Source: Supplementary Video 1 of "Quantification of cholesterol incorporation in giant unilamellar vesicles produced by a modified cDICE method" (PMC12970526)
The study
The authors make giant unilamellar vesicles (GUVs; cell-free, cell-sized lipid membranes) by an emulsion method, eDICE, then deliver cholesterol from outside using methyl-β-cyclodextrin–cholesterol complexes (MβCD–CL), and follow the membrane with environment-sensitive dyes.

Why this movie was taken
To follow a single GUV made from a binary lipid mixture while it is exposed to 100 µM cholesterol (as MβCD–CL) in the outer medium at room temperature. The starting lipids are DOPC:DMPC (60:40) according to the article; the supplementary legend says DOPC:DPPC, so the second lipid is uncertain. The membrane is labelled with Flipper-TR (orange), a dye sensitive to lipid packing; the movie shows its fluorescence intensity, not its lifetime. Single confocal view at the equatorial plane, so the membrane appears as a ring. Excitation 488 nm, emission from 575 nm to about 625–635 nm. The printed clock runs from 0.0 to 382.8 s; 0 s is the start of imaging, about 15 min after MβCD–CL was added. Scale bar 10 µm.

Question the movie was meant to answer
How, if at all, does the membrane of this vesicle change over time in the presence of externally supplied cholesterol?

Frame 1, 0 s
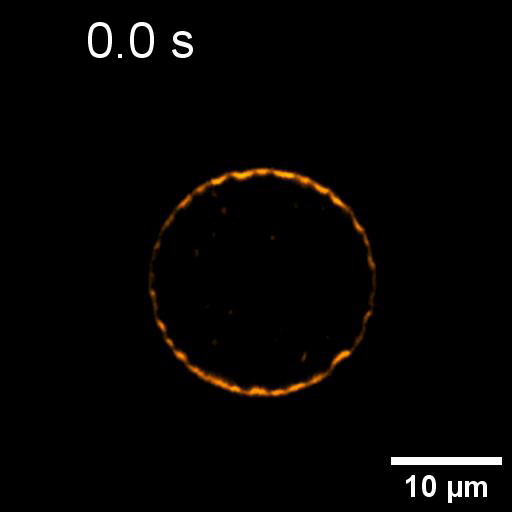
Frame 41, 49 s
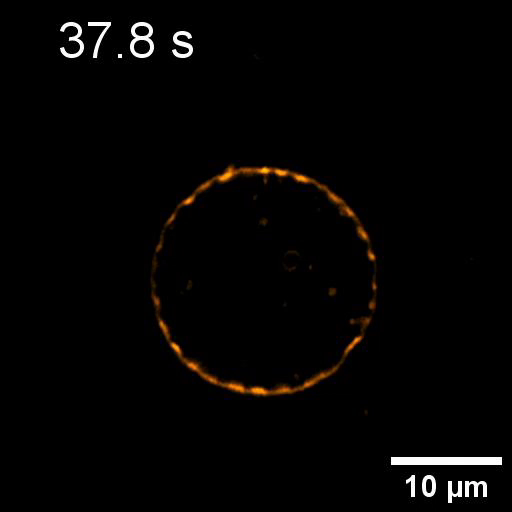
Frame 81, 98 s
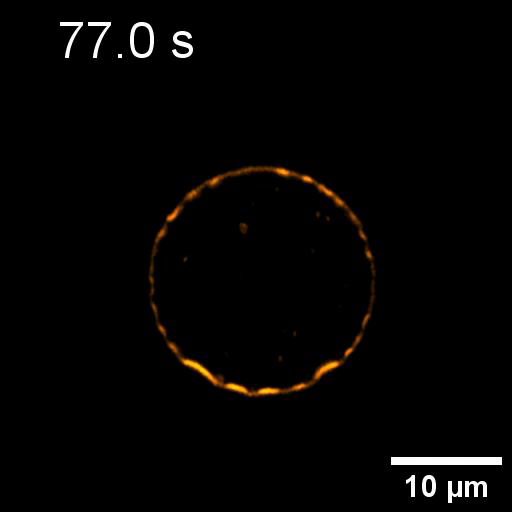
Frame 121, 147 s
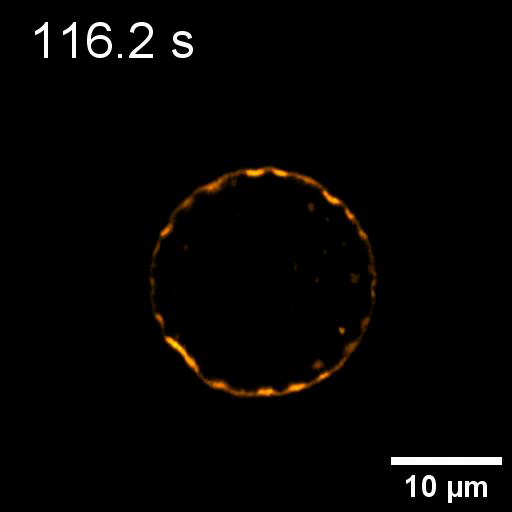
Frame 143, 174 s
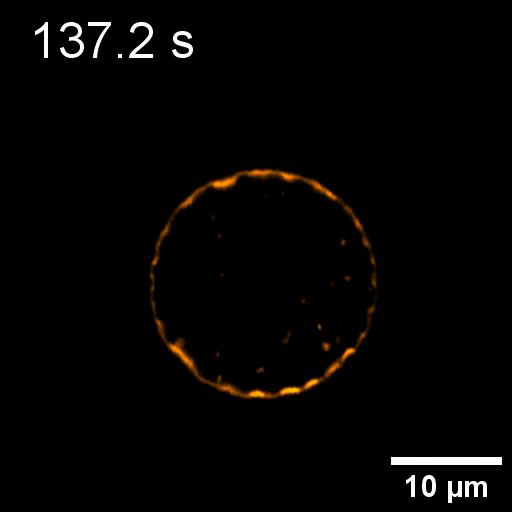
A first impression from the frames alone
Bright patches switch from flat or inward-dented and non-merging to outward-bulging and fusing, a possible solid-to-liquid change. Seen: until 137.2 s the many bright patches lie flat or dent inward and none visibly fuses. From 240.0 s there are fewer, longer patches, several bulge outward, and two fuse and round up within about 3 s at 359 to 362 s. Established: gel-like plates resist bending and do not round up, whereas line tension makes liquid domains bulge and coalesce; cholesterol can convert gel to liquid-ordered phase. Inference: the minority phase itself may have changed state, not only its size. The transition is unseen and no control is shown. If the second lipid is DMPC, gel at room temperature is much less certain.

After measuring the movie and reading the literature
Membrane patches switch from dented to bulging, merging
In one artificial vesicle given cholesterol, about twenty small, inward-dented bright membrane patches are replaced, across an unfilmed gap, by a few larger patches that sit flush or bulge outward and can merge; patch size alone does not explain the switch, and nothing here shows that the patches turned from solid to liquid.

First, what is missing: the switch happened in an unfilmed 103 s, there is no control movie, and no lifetime or bleaching test exists for the early patches. The first reader's solid-to-liquid idea needs one of these, so it cannot be tested directly here.

When cholesterol reaches a vesicle of mixed unsaturated and saturated lipid, ordered patches can separate from the fluid membrane. In this vesicle their form does change. Before the gap about 20 patches line the equator, and brightness goes with inward displacement in 73 of 73 images. All 9 of 9 tracked large patches are dented. Just after the gap 7 of 11 tracks are clearly convex, while 4 of 11 are still dented or flat; after frame 235, 9 of 9 follow the curvature of the sphere. One fusion is confirmed, at 359.0-361.8 s. So the reader is right about the change and the fusion, but early patches are dented rather than flat, and strong outward bulging is limited to 3 of 11 tracks for a time.

I first took this for coarsening alone. A size-matched comparison went against that: patches of 18-25 degrees have median curvature -0.84 before and about 1.1 after, and before the gap larger patches are displaced further inward. Something besides size changed.

That need not be melting of a solid. The largest early patch changes shape and its dent deepens, unlike a stiff flat plate, though a plate bent along one direction is not excluded by one section. Liquid-ordered domains can themselves be flat and numerous when line tension is low (PMC9415386), and bulging fluid domains can repel one another (reviewed in PMC11358708). Patch mobility does not separate the cases.

The source paper already says that small bright domains 'with negative curvature' fused into larger ones, citing this movie, and Fig. 6a shows both forms. It calls the phases liquid from late lifetimes, so the early state is assumed there too. Figs 4 and 5 show no such sequence.

My best account is liquid-ordered domains throughout (about 75%), coarsening while the bending balance shifts, through relaxing preferred curvature (about 35%) or altered slack or pressure (about 30%). Solid-to-liquid is about 12%. What is seen is a sign change at matched size, in one vesicle. Its cause, and any role of cholesterol, are untested. Filming the gap with lifetime imaging, at fixed osmotic pressure, would decide it.

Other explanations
1. Solid (gel) plates turned Lo by cholesterol (first reader): about 12%. For: solid domains tend to be flat, separate and repelling (PMC11358708); cholesterol can convert gel to Lo (established); the size-matched change means that something other than size changed, which this would provide. Against: 9 of 9 early tracks are concave rather than flat and the largest changes shape; flat domains also occur in the Lo phase (PMC9415386); the authors saw no domains without cholesterol; DMPC melts at about 24 C. A plate bent along one direction could look concave in one section, and true DPPC would make gel likelier, so it is not excluded.
2. Preferred curvature of Lo domains reversed as cholesterol- or cyclodextrin-induced leaflet asymmetry relaxed: about 35%. For: sign differs at matched size; early dents deepen with patch size. Against: cholesterol flips in milliseconds to minutes, imaging starts 15 min after addition, and no leaflet was measured.
3. Slack area, tension or pressure changed: about 30%. For: fewer wrinkles afterwards, elongated late shape; osmotic state changes domain number and shape in related vesicles (PMC9415386). Against: volume was not measured, and one equatorial plane cannot give it.
4. Size or merging alone: about 10%. Against: a check.
5. Splice, refocus or another vesicle: about 3%. Centre shifts about 55 px, but fitted radius matches (about 110.7 and 111 px).
Other: about 10%. Blur, bleaching or saturation are unlikely for the sign, as the same trace gives opposite signs.

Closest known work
PMC12970526 (source, opened): same sequence, dented then fused. What is left as new is small: the measured sign change at matched patch size, and that it is not size alone.
PMC9415386 (opened), nearest outside paper: DOPC/DPPC/cholesterol vesicles with fatty acids become polyhedral with many flat Lo domains when line tension is low, and with solid domains by another route; under osmotic pressure vesicles become spherical with fewer, larger domains. Same: flat domains, many-small versus few-large. Differs: flat rather than dented, fatty acids and osmotic stress rather than cholesterol delivery; no dent-to-bulge switch in one vesicle in the passages read.
PMC11358708 (opened): solid plates in fluid vesicles form spaced lattices; it reviews bulging fluid domains that repel. Differs: plates, no cholesterol delivery.
PMC6067860 (opened): cyclodextrin extraction promotes inward curvature in cells; extraction and anionic lipid, so only loosely related.
PMC4197780 and PMC10784401: search results only, not opened.
Recalled from memory, not openable (guessed ids): sterol-dependent Lo curvature, trapped coarsening, dimpled domains. Leads only, and they may already contain the remaining point.

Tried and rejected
Coarsening alone, my first answer: rejected by the size-matched comparison. Local radius-intensity correlation as the only index: it turns weakly negative after frame 235, so curvature was added. A first bare-membrane control with a narrow window was too noisy (sd 0.85); a wider one gave sd 0.37-0.49. Random windows on the early ring average 1.02, with 19% below 0, against 9 of 9 tracks on large patches. Patch mobility as a solid-liquid test: displacement sd 0.56 um early, 0.51 and 0.40 um late; solid plates also diffuse, so it does not discriminate and is not evidence for liquid. Brightness contrast (2.5-3.0 before, 3.1-4.3 after): not read as a phase change, since small patches are blurred. Early fusion search: none clean in plane, absence weak. Searches 14-20 and 25-27 returned no title or opening describing a dent-to-bulge switch on cholesterol delivery.

